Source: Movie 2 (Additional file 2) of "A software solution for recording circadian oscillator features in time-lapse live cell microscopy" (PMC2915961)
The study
The authors present Circadian Gene Express (CGE), a semi-automatic ImageJ plugin that tracks moving cells one at a time, outlines them and measures features such as reporter intensity, size and displacement. They test it on cultured mouse fibroblasts.

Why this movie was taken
It applies the software to NIH3T3 mouse fibroblasts transduced with SV40 large T antigen (a clonal line). The cells stably express Rev-VNP, a short-lived nuclear yellow fluorescent protein (Venus-NLS-PEST) driven by circadian Rev-erbα regulatory sequences. Cells were grown to confluence, and the methods give a 30 min dexamethasone treatment before filming. Single greyscale panel, widefield, 20× objective, YFP filter; printed clock 0 to 72 h, apparently one image every 30 min. Yellow outlines, numbers and darker yellow traces are software overlays on selected cells. Images are rescaled frame to frame, so displayed brightness may not be comparable across time. No scale bar.

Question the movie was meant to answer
How do reporter signal, nucleus size and position behave over time in individual cells of this line?

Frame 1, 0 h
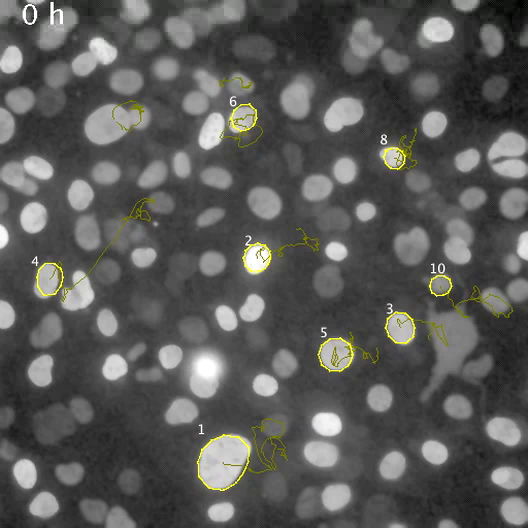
Each fibroblast in this crowded layer carries its own circadian clock, and its nucleus reports one output of it. In the known mouse clock, CLOCK and BMAL1 activate Rev-erbα through E-boxes until PER and CRY proteins accumulate and repress them, giving a cycle of roughly a day. REV-ERBα in turn represses Bmal1. Venus-NLS-PEST gathers in the nucleus and is quickly degraded, so its level should follow recent promoter activity. Dexamethasone, acting through the glucocorticoid receptor, normally induces Per1 and aligns the clocks; filming tests how each cell then cycles, moves and changes nuclear size. Large T antigen disables p53 and Rb, so division may continue despite confluence.

At 0 h most nuclei contain reporter, but unequally: cell 2 is very bright, cell 10 dim, and some neighbours barely visible. Clock phase, integrated reporter copies and focus could all contribute, so one frame cannot establish synchrony. Nuclear size also varies; cell 1's giant nucleus, mottled by darker patches that are probably nucleoli, suggests polyploidy, which T antigen can promote. Beside cells 3 and 10, one cell has reporter throughout its body and processes, perhaps because its nuclear envelope is compromised or import has failed. The intense, blurred round body is probably a rounded cell, mitotic or dying, above the layer.

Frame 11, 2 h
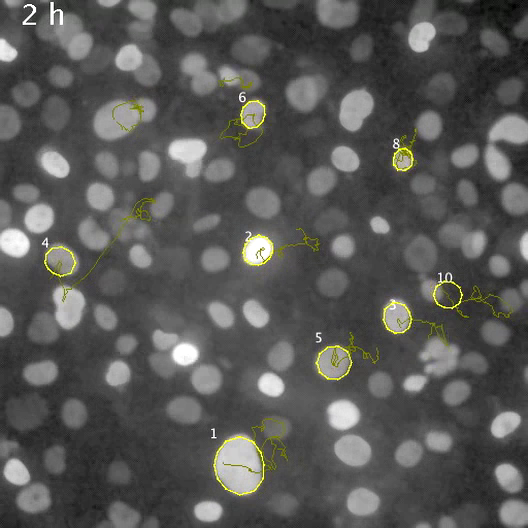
The cell that had reporter throughout its body beside cells 3 and 10 has probably just left an abnormal mitosis. Within the first hour its diffuse signal gives way to small scattered spots, which enlarge into a cluster of lobes by 2 h. Mitotic envelope breakdown would release Venus-NLS-PEST; envelopes reforming around scattered chromosomes would import it again, leaving many micronuclei. This fits better than a permanent envelope or import defect. T antigen can promote such missegregation, although apoptotic fragmentation remains possible.

The intense round cell becomes a compact, sharply focused nucleus, as if settling back into the layer; no clear pair of daughters appears. Crowding does not immobilise the cells: the bright nucleus beside cell 6 turns and slides over a dimmer neighbour, and cell 1's giant nucleus drifts.

Cells 4 and 5 dim relative to cell 1, possibly reflecting reduced promoter activity, but two hours is too short to establish circadian phase. Cell 10 keeps its reporter: from about 1.5 h its outline slides off the dim nucleus, which stays just beside it, so the empty trace is mistracking.

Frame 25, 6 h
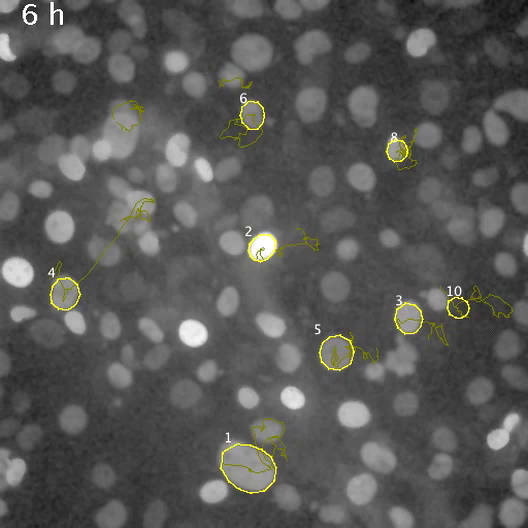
Most fibroblasts now lose reporter together, the first falling phase of the layer. Between 0 and 6 h the nuclear signal of cells 1, 3, 4, 5 and 6 drops by roughly 40-50% and that of a typical unnumbered nucleus by about a quarter, while cell 2 barely dims, so rescaling alone is an unlikely cause. PER/CRY repression after dexamethasone could lower Rev-erbα output, with PEST-driven turnover making the drop visible, though one falling phase does not yet show a cycle.

Several T-antigen fibroblasts divide despite confluence, so the reporter is also reset in space. The clearest is near the side edge beyond cell 1: its nuclear signal spreads at about 3-3.5 h, as expected when envelope breakdown releases Venus-NLS-PEST, and two compact nuclei hold it by about 4 h. The large nucleus beside cell 4 releases its reporter at about 5 h and two smaller nuclei appear within the next hour; cell 4 moves into the vacated space.

The lobed cluster near cell 3 persists for four hours without dispersing, which fits a surviving micronucleated cell better than apoptosis. Cell 10's outline still lies beside its dim nucleus.

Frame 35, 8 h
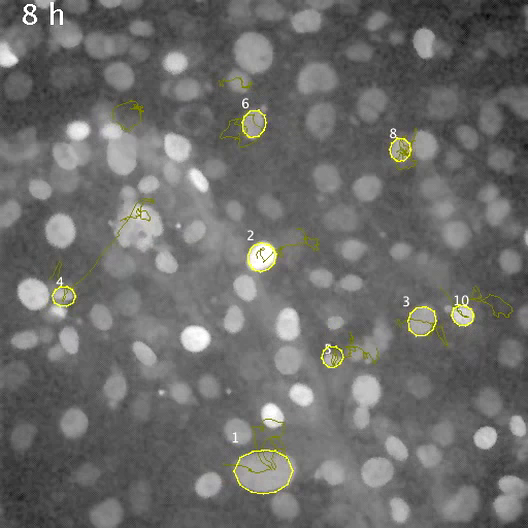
Mitosis is now rewriting nuclear size and reporter concentration while the layer stays at low Rev-erbα output. The clearest division is in a dim unnumbered cell to one side of cell 1: its Venus-NLS-PEST signal spreads through the cell by 6.5 h, two bodies appear side by side by about 7.5 h, and two separated nuclei are present at 8 h, having probably re-imported the reporter.

Cells 4 and 5 probably divide too. Each large, dim nucleus gives way at about 8.5 h to one less than half its projected area, with a second small nuclear body beside it, although the division itself falls between images. The outline apparently follows one daughter. Their earlier dimming could therefore partly reflect dilution as nuclei swelled before division, rather than clock repression alone.

Cell 10's outline lands back on the nucleus it had slipped off, at about 7-7.5 h, and that nucleus is now brightening, so the recovery combines re-tracking with a real rise. The lobed cluster near cell 3 drifts and fades or defocuses, so its survival is less certain. Cell 2 stays bright.

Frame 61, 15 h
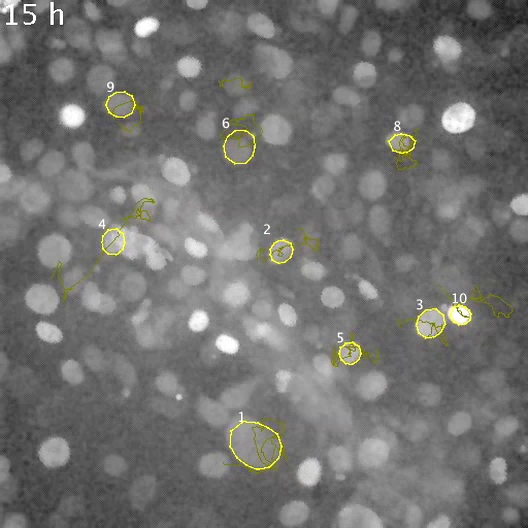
The layer now lies in its first trough of Rev-erbα output, lowest around 12 h, and against it cells 2 and 10 move in opposite directions. Cell 2 stays at the top of the display until about 9 h, then falls steadily through 15 h, with no division visible; cell 10, already rising from 7 h, is very bright by 10 h and stays so. Frame rescaling alone cannot produce opposite changes, so these cells probably differ in promoter activity or reporter turnover. Different clock phases after dexamethasone are possible, and PEST-driven degradation would allow cell 2's fall within hours.

A bright fibroblast between cells 1 and 2 divides around 9 h. Its two compact daughter nuclei separate and remain similarly bright to 15 h, consistent with equal inheritance and shared regulation.

Another bright cell crosses cell 1's giant nucleus from about 10 to 12 h, temporarily contaminating its intensity measurement. Cell 4's nucleus enlarges as it migrates, mostly after 12 h, and cell 6's also grows. The mottled nucleus in cell 4's path collapses into lobes, suggesting deformation or degeneration.

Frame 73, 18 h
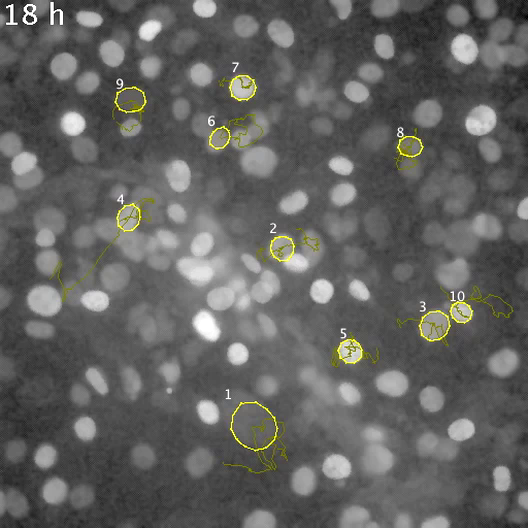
Several divisions now reshape the layer while many T-antigen fibroblasts raise their reporter level. In a cell touching cell 1, Venus-NLS-PEST is spread through the body at 15 h. Within about half an hour two compact nuclei appear, and they move apart while brightening together. Re-import explains the first concentration. The rise over the next two hours probably needs new reporter synthesis too, as expected if sisters inherit the same clock phase. A large nucleus to the other side of cell 1 follows the same course: diffuse at 16 h, two nuclei by 17 h. Cell 6's large nucleus gives way to a much smaller one around 16 h, so it probably divided unseen, though a track switch is possible.

Cells 5 and 7 brighten while cell 10 falls from its peak and cell 1 dims further. Rescaling cannot cause these opposite trends, which suggest differing promoter phases. The very bright pair between cells 1 and 4 slides together and overlaps by 18 h, which is more likely crowding than fusion.

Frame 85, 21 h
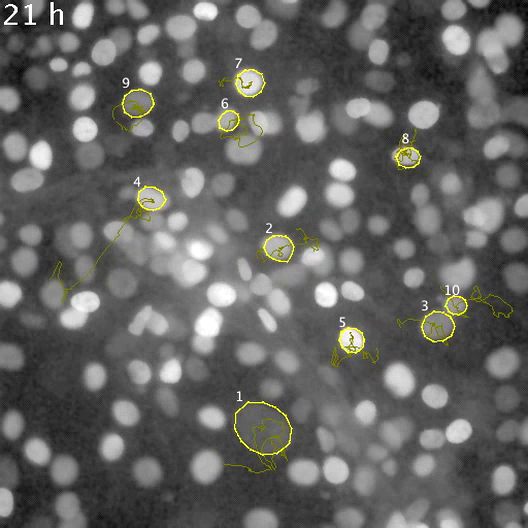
The layer is moving further into high Rev-erbα output while T-antigen fibroblasts keep dividing. Cells 5 and 7 brighten further, cell 4 rises, and many unnumbered nuclei become more conspicuous. Cell 10 keeps fading and cell 1 stays dim as its giant nucleus appears to enlarge. Rescaling or sharper focus may exaggerate the general rise but not these opposite trends, so a broad peak with out-of-phase or weakly expressing cells fits better than tight synchrony.

The clearest division is near the far end of cell 4's old path. A large nucleus loses its boundary by about 19 h and Venus-NLS-PEST spreads through the cell. Two compact nuclei concentrate it again by 20 h, then move apart, one sliding against an oval neighbour. About an hour from release to re-import fits mitosis.

Cell 2's outline takes in part of a bright neighbour from about 18.5 to 20.5 h, inflating its measured signal. Cell 8's nucleus slides a short way and roughly doubles its reporter signal with no change in area and no sister nucleus, so it has probably joined the rise without dividing.

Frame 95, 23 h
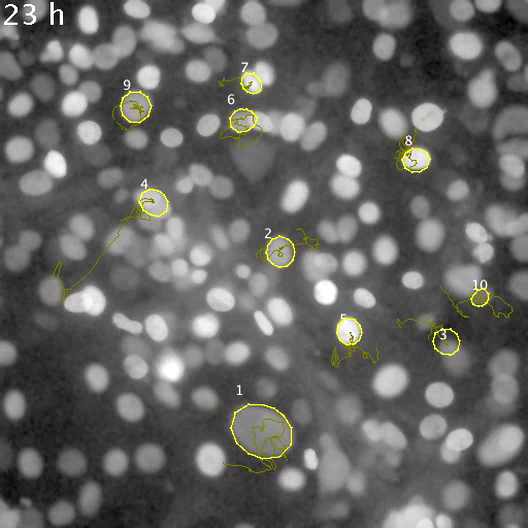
Cell 7 divides near the peak of its Rev-erbα output, so mitosis now interrupts a strong reporter rise. Its nucleus stays very bright to about 22 h, dims at 22.5 h as Venus-NLS-PEST escapes the opening envelope, and by 23 h is replaced by two smaller bright nuclei. The outline follows only one. This brief dip reflects redistribution, and the rapid recovery fits re-import, not a clock-driven fall and rise.

Cell 3 probably divides too, at low output: its dim nucleus loses its edge at 22.5 h, leaving a faint halo beyond the outline, and small separate nuclear bodies lie to either side by 23.5 h. Below and to one side of cell 6, one nucleus spreads at 21.5 h and becomes two by 22 h; the large nucleus directly below cell 6 spreads through a triangular body at 23.5 h, as does one beyond cell 1 at about 23 h. An intense nucleus between cells 1 and 4 becomes a haloed body, probably a rounding mitotic or dying cell.

Cell 8 keeps brightening as the outlined nucleus widens, consistent with continued reporter synthesis, though a brighter nucleus also outlines larger. Cell 5 remains bright. Cell 10's outline holds almost no signal, through loss or mistracking.

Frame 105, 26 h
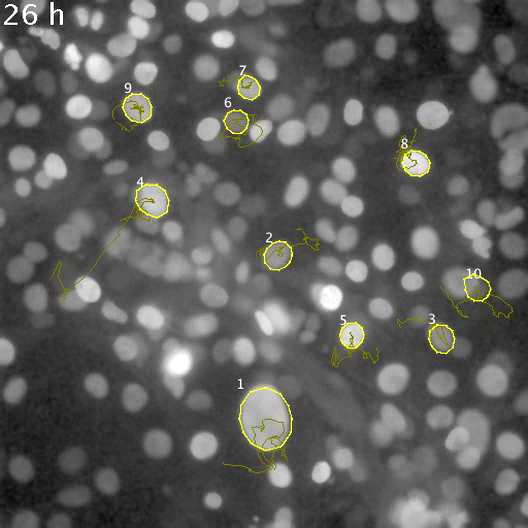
Cell 1 now moves into higher Rev-erbα output while several earlier high expressors turn down. Its giant nucleus brightens steadily from 23 to 26 h as the neighbour between it and the edge dims, so rescaling cannot explain the rise. It turns and drifts toward cell 2 with little change in projected area, which argues against concentration by shrinkage. New Venus-NLS-PEST synthesis is likely, possibly from a clock running later than its neighbours', though nuclear thickening could add widefield signal.

Cells 6 and 7 fade, cell 5 more slightly, while cells 4 and 8 stay bright. Cell 7's fade follows its division, so falling promoter activity and expansion of a daughter nucleus could both contribute.

The diffuse cell beyond cell 1 regains compact nuclear signal by about 24 h, and the triangular one below cell 6 resolves into two small, dim nuclei by 24.5 h, so both have finished mitosis. The intense haloed body between cells 1 and 4 persists for three hours without dividing, making normal mitosis less likely than arrest or death. Cell 3's outline settles on one small nucleus, probably a daughter, and cell 10's onto signal beside a brighter neighbour, so neither trace continues unbroken.

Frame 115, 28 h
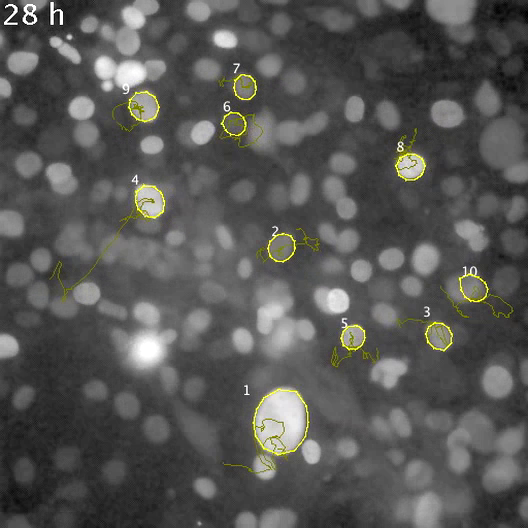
Cell 1 climbs further into high Rev-erbα output while cells 2, 5 and 7 fade, so the reporter phases keep diverging. Its giant nucleus brightens to 28 h without shrinking, which supports continued Venus-NLS-PEST synthesis over simple concentration. Cells 4 and 8 remain comparatively bright.

Division continues in both halves of this spread. Between cells 1 and 3, a large nucleus loses its boundary shortly after 26 h and its reporter spreads in a broad patch. By about 27 h the signal has gathered into one lobed cluster, which persists at 28 h. Release and rapid re-import fit mitosis, but the lack of two separated nuclei suggests missegregation or failed cytokinesis, as in the earlier micronucleated cell. At 28 h, cell 1's neighbour opposite cell 5 becomes a diffuse spindle-shaped body, and the nucleus beside cell 6 blurs outward; both have probably just opened their envelopes.

The intense haloed body shifts toward cell 4 still undivided, so it is probably loosely attached and arrested or dying.

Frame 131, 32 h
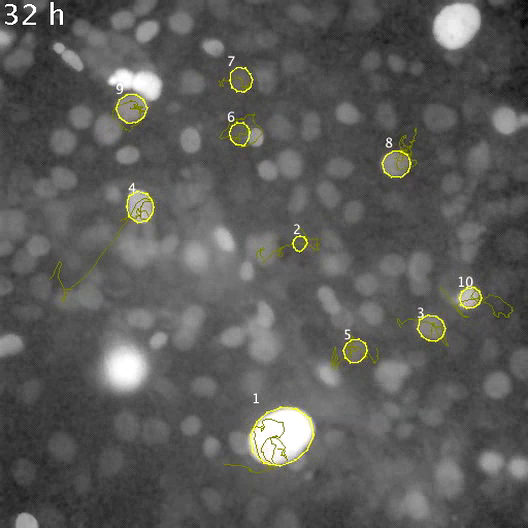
Two giant nuclei now rise to high reporter levels while the rest of the layer turns down. Cell 1 brightens until its display saturates at about 30 h, and a second giant nucleus, far beyond cell 8, goes from grey to very bright, mostly from 29 h. Cells 5, 7 and 8, and the bright nucleus near cell 5, fade. Rescaling may deepen the general dimming but cannot make both trends. Probably these large, perhaps polyploid cells run at a later clock phase; escaping dilution by division may also help. Two cells cannot establish a link with size. Cell 1 turns without clearly shrinking, so synthesis still fits.

The diffuse spindle-shaped cell by cell 1 resolves into two small nuclei by about 29.5 h, which confirms mitosis. The blurred cell beside cell 6 yields two small nuclei, the first clear by 30.5 h, and they move apart by 32 h, so it divided too; one of them lies under cell 6's outline and contaminates it.

The haloed body drifts, still undivided. Cell 2's outline collapses onto an almost empty spot at about 32 h and cell 10's shrinks onto a small, brighter nucleus, so both traces may reflect mistracking.

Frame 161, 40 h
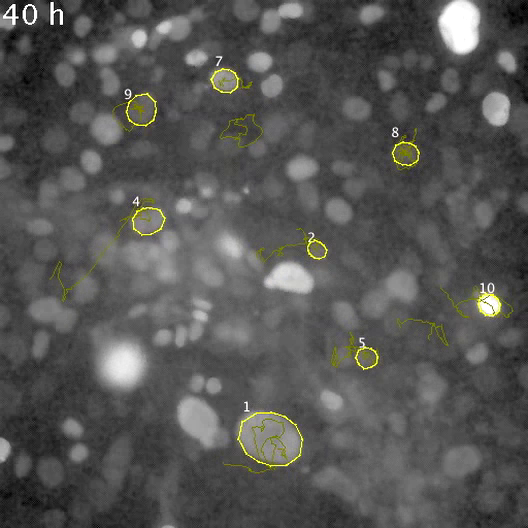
Cell 1 now turns down from its peak as other T-antigen fibroblasts turn up. Its giant nucleus holds saturated Venus-NLS-PEST until about 34 h, falls steeply to about 37-38 h, then more slowly. It neither divides nor swells enough to explain this by dilution, so repression of the Rev-erbα promoter, probably by PER/CRY, plus PEST-driven turnover fits best. The far giant nucleus saturates from about 35 h and stays there, so it runs later still. Cell 10 climbs to saturation by about 35-36 h, a large half-moon nucleus beside cell 2 emerges from 35.5 h and brightens to 40 h, the large nucleus beside cell 1 brightens after 37 h, and cell 7 recovers by 40 h, perhaps starting a second daily rise. Cell 8 stays dim.

The bright lobed bodies by cell 9 separate by 35 h; one crosses cell 6's outline, briefly inflating its signal, and reaches cell 4. It breaks into compact fragments at about 36.5 h and its partner by 38 h, probably apoptosis, though micronucleation remains possible. Cells 3 and 6 lose their outlines by 37 h, which shows that tracking ended, not that they died.

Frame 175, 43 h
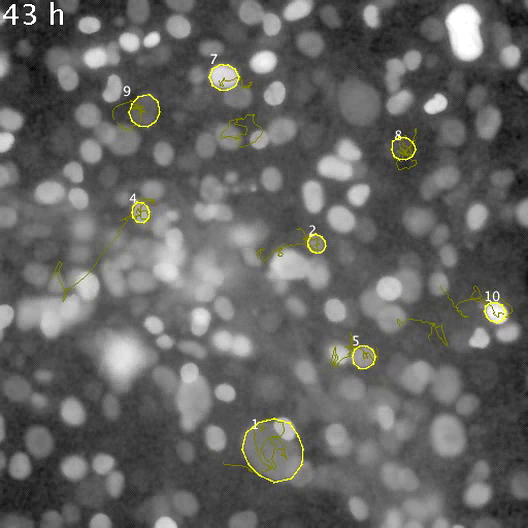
A second wave of Rev-erbα output is now spreading through the layer, about a day after the first rise at 18-21 h and up from a trough near 37 h. Cell 7 brightens steadily, cell 5 more modestly, and many unnumbered nuclei emerge from the background, consistent with renewed promoter activation by CLOCK-BMAL1 in many cells. Rescaling and sharper focus may exaggerate the rise, but not the exceptions: cell 1 and the large nucleus beyond cell 8 dim, cell 10 slips from saturation, and cells 8 and 9 stay dark. The clocks therefore look only loosely aligned.

Cell 4's outline drops to a much smaller nucleus around 41.5 h, probably through an unseen division or a track switch. A small bright nucleus overlaps cell 1's giant one from about 42 h, so its measured signal will overstate its own output. The half-moon nucleus by cell 2 dims and loses its edge, through envelope opening or defocus. The haloed body becomes angular by 43 h; if it is respreading, death is less likely, though overlap with neighbours could look similar.

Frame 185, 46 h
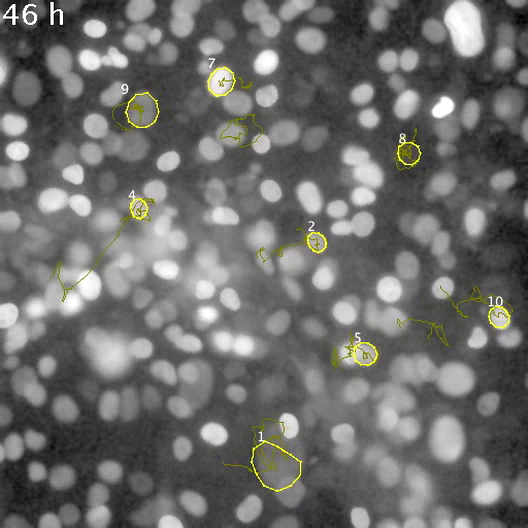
The second wave of Rev-erbα output continues while fibroblasts keep dividing within it. Cell 7 reaches its second peak at about 45-46 h and cell 5 rises modestly, alongside many unnumbered nuclei; cell 9, dark until now, nearly doubles its signal. Cell 10 fades, cell 8 stays dark, and the far giant nucleus slips just below saturation by 46 h. These opposite trends still point to loosely aligned clocks.

Three divisions are visible. A round nucleus between cell 1 and the far side edge spreads its Venus-NLS-PEST through an elongated body at about 45 h, and two small nuclei hold it half an hour later. A nucleus beside cell 2 turns diffuse at 45 h and is likewise replaced by two compact ones. Between cells 7 and 8, a large dim disc of reporter gives way at 44 h to two small nuclei that brighten over the next hour.

Cell 1's small bright neighbour slides clear, ending that contamination, but the outline now cuts across the giant nucleus, so its apparent shrinkage is probably segmentation. Neighbouring nuclei emerge from beside the haloed body, which stays blurred: its angular shape probably came from overlap, not respreading.

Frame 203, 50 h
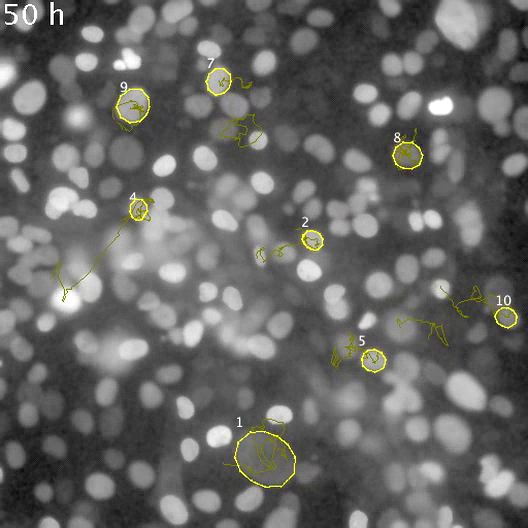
Cell 7 now turns down from its second Rev-erbα peak while cell 9 rises, so the second wave is passing through cells at different phases. Cell 7 was brightest around 45-46 h, roughly a day after its 21-22 h peak, which fits circadian repression with rapid Venus-NLS-PEST turnover, although division interrupted the first peak. Cell 10 also fades, while cell 8 enlarges and lifts slightly.

The far giant nucleus now falls steadily, losing about a quarter of its displayed level between 46 and 50 h without any lasting increase in area. Dilution by swelling is therefore unlikely, and reduced promoter activity with rapid turnover fits better, as it did when cell 1 fell.

Between cells 8 and 10, reporter spreads through a broad cell body from about 48 h, then concentrates in two compact nuclei at 49.5 h that brighten by 50 h: envelope opening, then re-import after mitosis. The large oval nucleus beside cell 2 dims and gives way to smaller ones, probably another division.

Cell 1's outline again encloses its whole, still dim nucleus, confirming that its shrinkage was segmentation.

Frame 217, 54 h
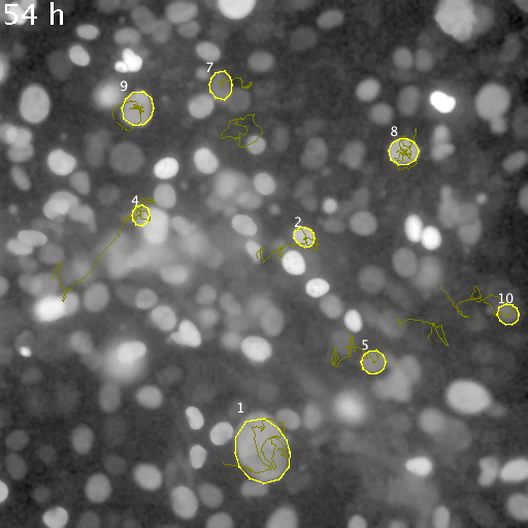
Cell 1 now enters a second rise in Rev-erbα output while earlier high expressors turn down. Its giant nucleus brightens mainly after 52 h, about 20 h after its saturated plateau near 32-33 h, and turns without shrinking much. Renewed Venus-NLS-PEST synthesis therefore fits better than concentration, and the timing suggests a late-phase clock running a second cycle. The two bright nuclei beside it dim over the same hours, as do cells 5 and 7, so rescaling cannot explain the rise. Cell 8 also brightens clearly, ending its long trough, and cell 10 stays dim.

The sister nuclei between cells 8 and 10, formed near 49 h, brighten together and remain similar. Re-import explained their first signal; hours later, shared promoter activity is likelier.

Between cells 2 and 5, a bright nucleus slides off a persistently dimmer one, showing two overlapping cells with different reporter levels. The small nucleus nearer cell 5 rotates and changes shape as it moves, probably squeezed by neighbours.

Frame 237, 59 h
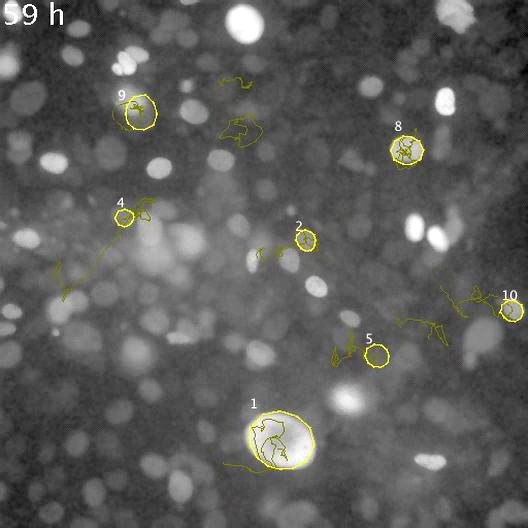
Cell 1 climbs into its second Rev-erbα peak while most of the layer sinks into a trough. Its giant nucleus brightens throughout and nearly saturates by 59 h, still rising 27 h after the middle of its 30-34 h plateau, so its cycle probably runs longer than that. It turns and glides toward cell 5 and grows slightly in projected area, so concentration by shrinkage is excluded and renewed Venus-NLS-PEST synthesis under a late-phase clock fits best. Its outline lags behind the advancing edge near 57-58 h.

Cell 5 fades almost into the background, and the chain of nuclei between it and cell 2 dims stepwise, probably through PER/CRY repression and rapid turnover. Rescaling around brighter nuclei may deepen this, but cell 10 rises modestly, and the sisters between cells 8 and 10 stay bright together, as shared phase would predict.

A large nucleus migrates toward cell 10, turning and dimming; a small lobe travels with it throughout, so a micronucleus or bleb is likelier than a chance neighbour.

Cell 9 darkens, but a bright blurred neighbour intrudes on its outline. Cell 4's outline briefly widens, then settles on a small dim nucleus, probably mistracking. Cell 7's tracking ends by 55 h.

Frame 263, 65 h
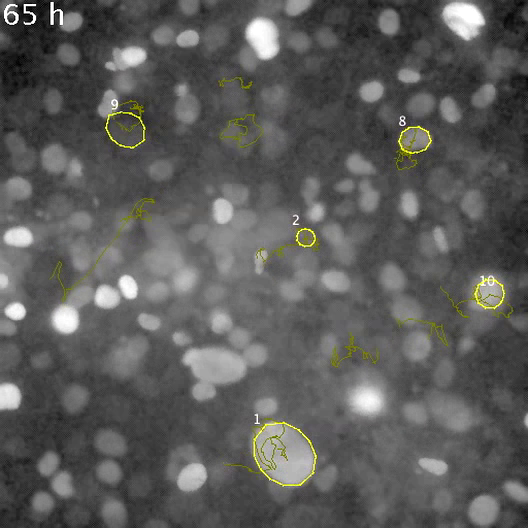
A third wave of Rev-erbα output now lifts many fibroblasts while cell 1 falls from its second peak. Cell 1's giant nucleus is brightest at about 60-61.5 h, then fades to even grey by 65 h without dividing or swelling enough to explain it, so probable PER/CRY repression again fits best. Its peaks lie roughly 29 h apart. The far giant nucleus rises again as cell 1 falls, mainly from 62 h, and is close to saturation by 65 h, so it cycles too; its outline has wrinkled and shrunk, so concentration may add to synthesis. Many unnumbered nuclei emerge mainly after 63 h, about a day after the second rise. The sisters between cells 8 and 10 dim together from about 62 h, consistent with shared phase.

Near cell 4's old path, a dim nucleus loses its boundary by 60.5 h, two small nuclei appear by 61 h, and both brighten strongly by 64 h: probably mitosis, re-import, then new Venus-NLS-PEST synthesis.

A broad, lobed nucleus emerges from about 60-61 h between cell 1 and that pair, through renewed expression or failed chromosome segregation. Cell 10's bright nucleus leaves its place at 62 h as an intense blurred body appears beside the emptied outline, then spreads into a broader, hazy nucleus; probably the cell rounded and resettled, though a switch to a neighbour is possible. Tracking of cells 4 and 5 ends by 64 h.

